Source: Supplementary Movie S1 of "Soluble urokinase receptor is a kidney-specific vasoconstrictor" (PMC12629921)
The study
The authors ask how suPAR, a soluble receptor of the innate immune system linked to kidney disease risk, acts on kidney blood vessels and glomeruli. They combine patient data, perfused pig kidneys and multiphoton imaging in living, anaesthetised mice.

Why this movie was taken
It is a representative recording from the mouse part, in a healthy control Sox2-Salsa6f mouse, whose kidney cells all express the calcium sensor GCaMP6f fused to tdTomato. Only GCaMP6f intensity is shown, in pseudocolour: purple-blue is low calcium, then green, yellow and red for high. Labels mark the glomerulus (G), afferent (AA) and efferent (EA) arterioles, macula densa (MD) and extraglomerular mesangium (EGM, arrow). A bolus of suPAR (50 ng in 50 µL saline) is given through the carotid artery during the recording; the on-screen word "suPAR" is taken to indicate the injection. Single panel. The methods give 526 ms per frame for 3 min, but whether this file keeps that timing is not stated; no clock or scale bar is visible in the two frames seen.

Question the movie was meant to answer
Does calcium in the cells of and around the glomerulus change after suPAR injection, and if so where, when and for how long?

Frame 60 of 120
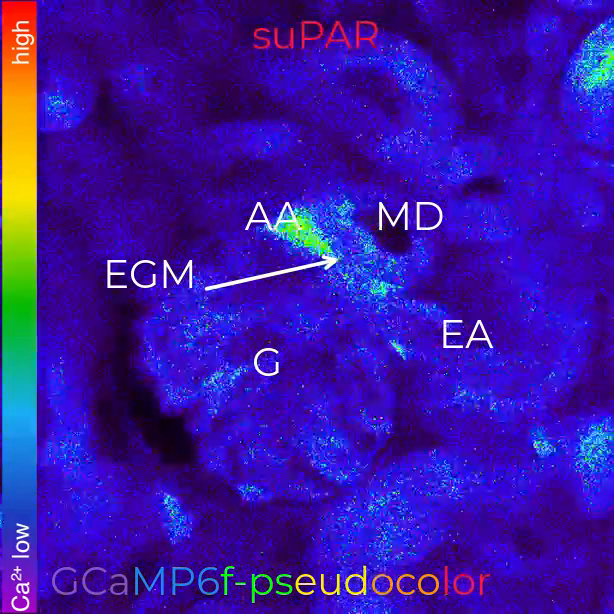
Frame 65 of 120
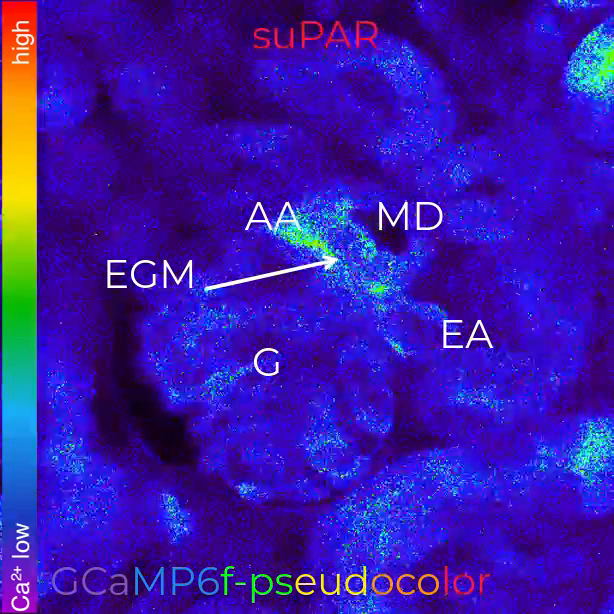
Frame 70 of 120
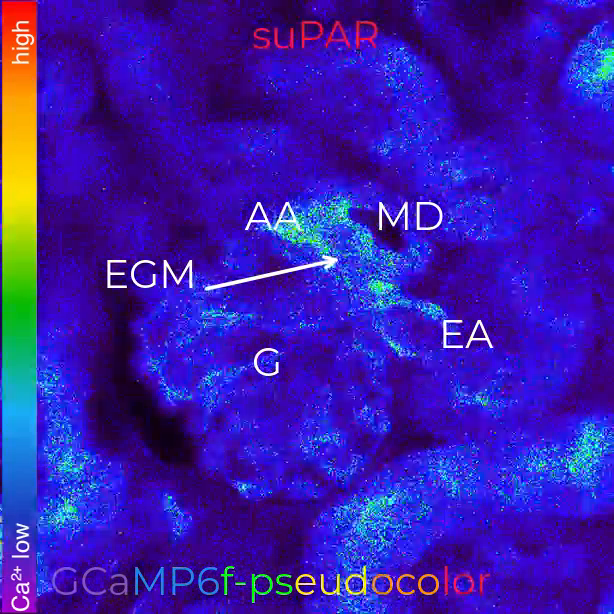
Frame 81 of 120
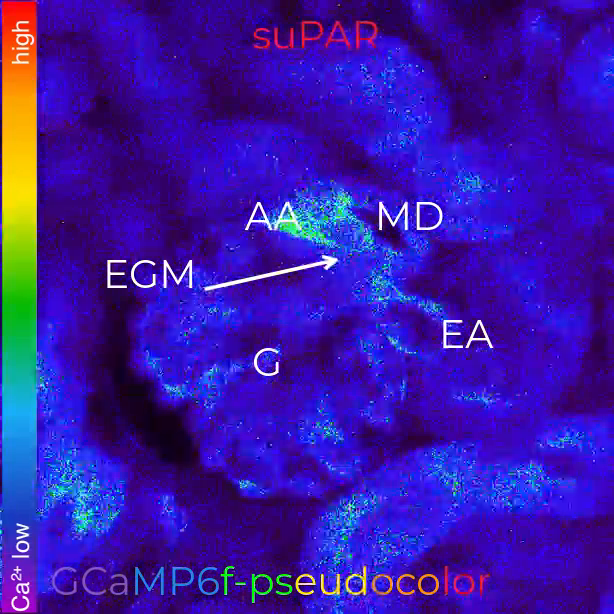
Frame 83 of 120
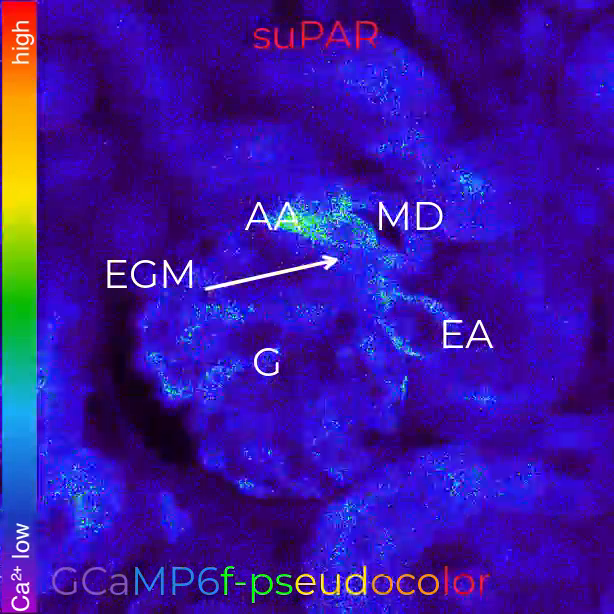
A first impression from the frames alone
A sharp, sustained calcium response confined to the vascular pole, with the tuft not following. Seen: GCaMP6f steps up in the mesangium at frame 59 and at the afferent end at frame 60, reaches the green-yellow range, stays raised to about frame 83 and has mostly cleared by frame 90. The tuft brightens only about as much as tissue outside the glomerulus. The onset is much steeper than the slow brightening of the field, so movement through the plane alone explains it poorly. Known: mesangium, renin cells and arteriolar muscle are coupled by gap junctions. Inference: circulating suPAR, or the bolus, excites the extraglomerular network before or instead of intraglomerular cells. That is surprising for a molecule usually discussed in relation to podocytes.

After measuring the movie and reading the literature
Calcium jumps at glomerular pole after suPAR
In one recording, calcium jumps abruptly where the arterioles enter a mouse kidney glomerulus shortly after an immune protein called suPAR is injected, which is the result the paper itself reports; nearby tubules respond too, and the tissue shifts under the microscope at the same time.

The decisive control cannot be run: this movie shows one glomerulus, one injection and no tdTomato channel. What follows is one event.

The macula densa, extraglomerular mesangium (EGM) and arteriolar walls meet at the vascular pole, where afferent tone is set. The first reader saw calcium jump there after suPAR while the tuft stayed behind.

The jump is seen. With pseudocolour inverted to an ordinal index, EGM steps at frame 59 and the afferent end at frame 60, to 2.2-2.4 times baseline. Divided by the tuft, the steps are 8.7 and 12.2 times baseline frame-to-frame noise, and they survive drift tracking. In 44 baseline frames the pole passed 3 SD in none (EGM) or one (afferent); after the label, in 36 and 25 of 76. The afferent end clears by frame 90; EGM needs until about frame 100.

Several measurements go against the wording. The response is not confined: 12 of 42 pole patches step by more than half of baseline, but so do 21 of 541 outside and 4 of 92 in the tuft. The largest step of all is a right-edge tubule, and tubules outshine the pole at frames 74-76. The efferent root does not exceed the tuft. The field brightens from frame 46 while tissue shifts 10-15 pixels and leaves its baseline plane. Movement plausibly explains that slow component; it explains the step poorly, because the tuft plane is nearly unchanged at frames 58-60.

The tuft mean rises 1.45 times, the field 1.55 times, so the reader is right about the average. That is weak evidence for a silent tuft: 11 of 92 tuft patches reach twice baseline, some at the moving rim.

Cause and mechanism are untested here. suPAR as trigger rests on the paper's groups of five mice: vehicle flat, anti-uPAR blocking, with allocations not masked. Gap-junction spread is inference: EGM leads by one frame, yet cells between fill last. The macula densa wall shows no step.

The finding is the paper's headline. The Movie S1 legend names EGM, Fig. 4B apparently shows this glomerulus and Fig. 4C plots EGM by dose; the text adds intraglomerular mesangium and proximal tubule. Fig. S5 gives only suPAR levels. The nearest other paper opened, PMC11466195, shows the same kind of response to ET-1 and AngII, with the mesangium responding. What remains is minor: no average tuft rise above the field, and onset 14-15 frames after the label against the figure's 5 s, with file timing unknown. Movie S2 is a perfusion rig.

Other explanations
1. Movement or refocus bringing bright cells into the plane. For: 10-15 px displacement, loss of structural match, field-wide rise and return, 4 of 92 tuft patches also step. Against: the pole step survives drift tracking; no tuft plane jump at f58-60; the adjacent macula densa wall does not step. Cannot be closed without tdTomato. About 0.7 for the slow component, 0.1 for the step.

2. Pressure or volume effect of the 50 uL bolus. For: immediate field-wide change and motion; PIEZO2-dependent calcium in juxtaglomerular cells (PMC12695021); suPAR raised pressure about 7 mmHg (Fig. 4E). Against: vehicle flat and antibody-blocked, n=5. About 0.1 for the bolus alone; an autoregulatory component secondary to suPAR is not excluded.

3. Spontaneous transient. For: the top-right tubule fires at f8-21 before injection, and an efferent-side flash appears at f103-107 (supplied frames). Against: 0 of 44 (EGM) and 1 of 44 (afferent, 3.1 SD) baseline frames above 3 SD, against post-label maxima of 13.7 and 19.3 SD; group data. 44 frames is a short baseline. About 0.05.

4. Driven from the macula densa. Against: tuft-normalised wall 1.02-1.05 at f58-61, no step; published macula densa signals do not conduct to contractile cells. About 0.05.

5. Display scaling or splice. Against: the step is local, and the only duplicate is 43/44. Below 0.02.

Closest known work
Nearest: PMC12629921 (source, opened): same event, reporter and dose, already plotted with vehicle, dose and antibody groups. Left as new: nothing at the level of the finding; only movie-level details (tuft mean not above field, simultaneous tubule step, drift).

PMC11466195 (opened by passages): carotid ET-1 + AngII in Ren1d-GCaMP5 mice raises afferent smooth muscle calcium 5.9-fold; ET-1 raises intraglomerular mesangium 4.5-fold and distal tubule 2.7-fold with delay. Same approach and kind of response; different agonist, and there the intraglomerular mesangium does respond.

PMC11142747 (opened by passages): basal calcium in macula densa, EGM, intraglomerular mesangium and arterioles; macula densa signals do not spread to contractile cells. No suPAR in the passages read.

PMC12695021 (opened by passages): PIEZO2-dependent spontaneous juxtaglomerular calcium oscillations and reported electrical coupling. No agonist bolus in the passages read.

PMC7431600 (not opened; abstract opening only): reduced local and conducted afferent constriction without connexins 40 and 45.

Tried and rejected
Plane jump as cause of the step: disfavoured by adjacent-frame correlation and drift-tracked traces, not closed without tdTomato. Global brightness change: rejected by tuft normalisation. Confinement to the pole: rejected by patch counts, 21 of 541 outside patches also step. Efferent-root response: not above the tuft. Macula densa lead: not seen. EGM-to-afferent wave: order EGM f59, afferent f60 survives tracking, but intermediate cells fill later (f61-62), so no ordered spread is shown. Registration of the upper-right box failed after f70; those values were not used. Index was not converted to true F/F0 because the colour scale is uncalibrated. Patches overlap label text in places.

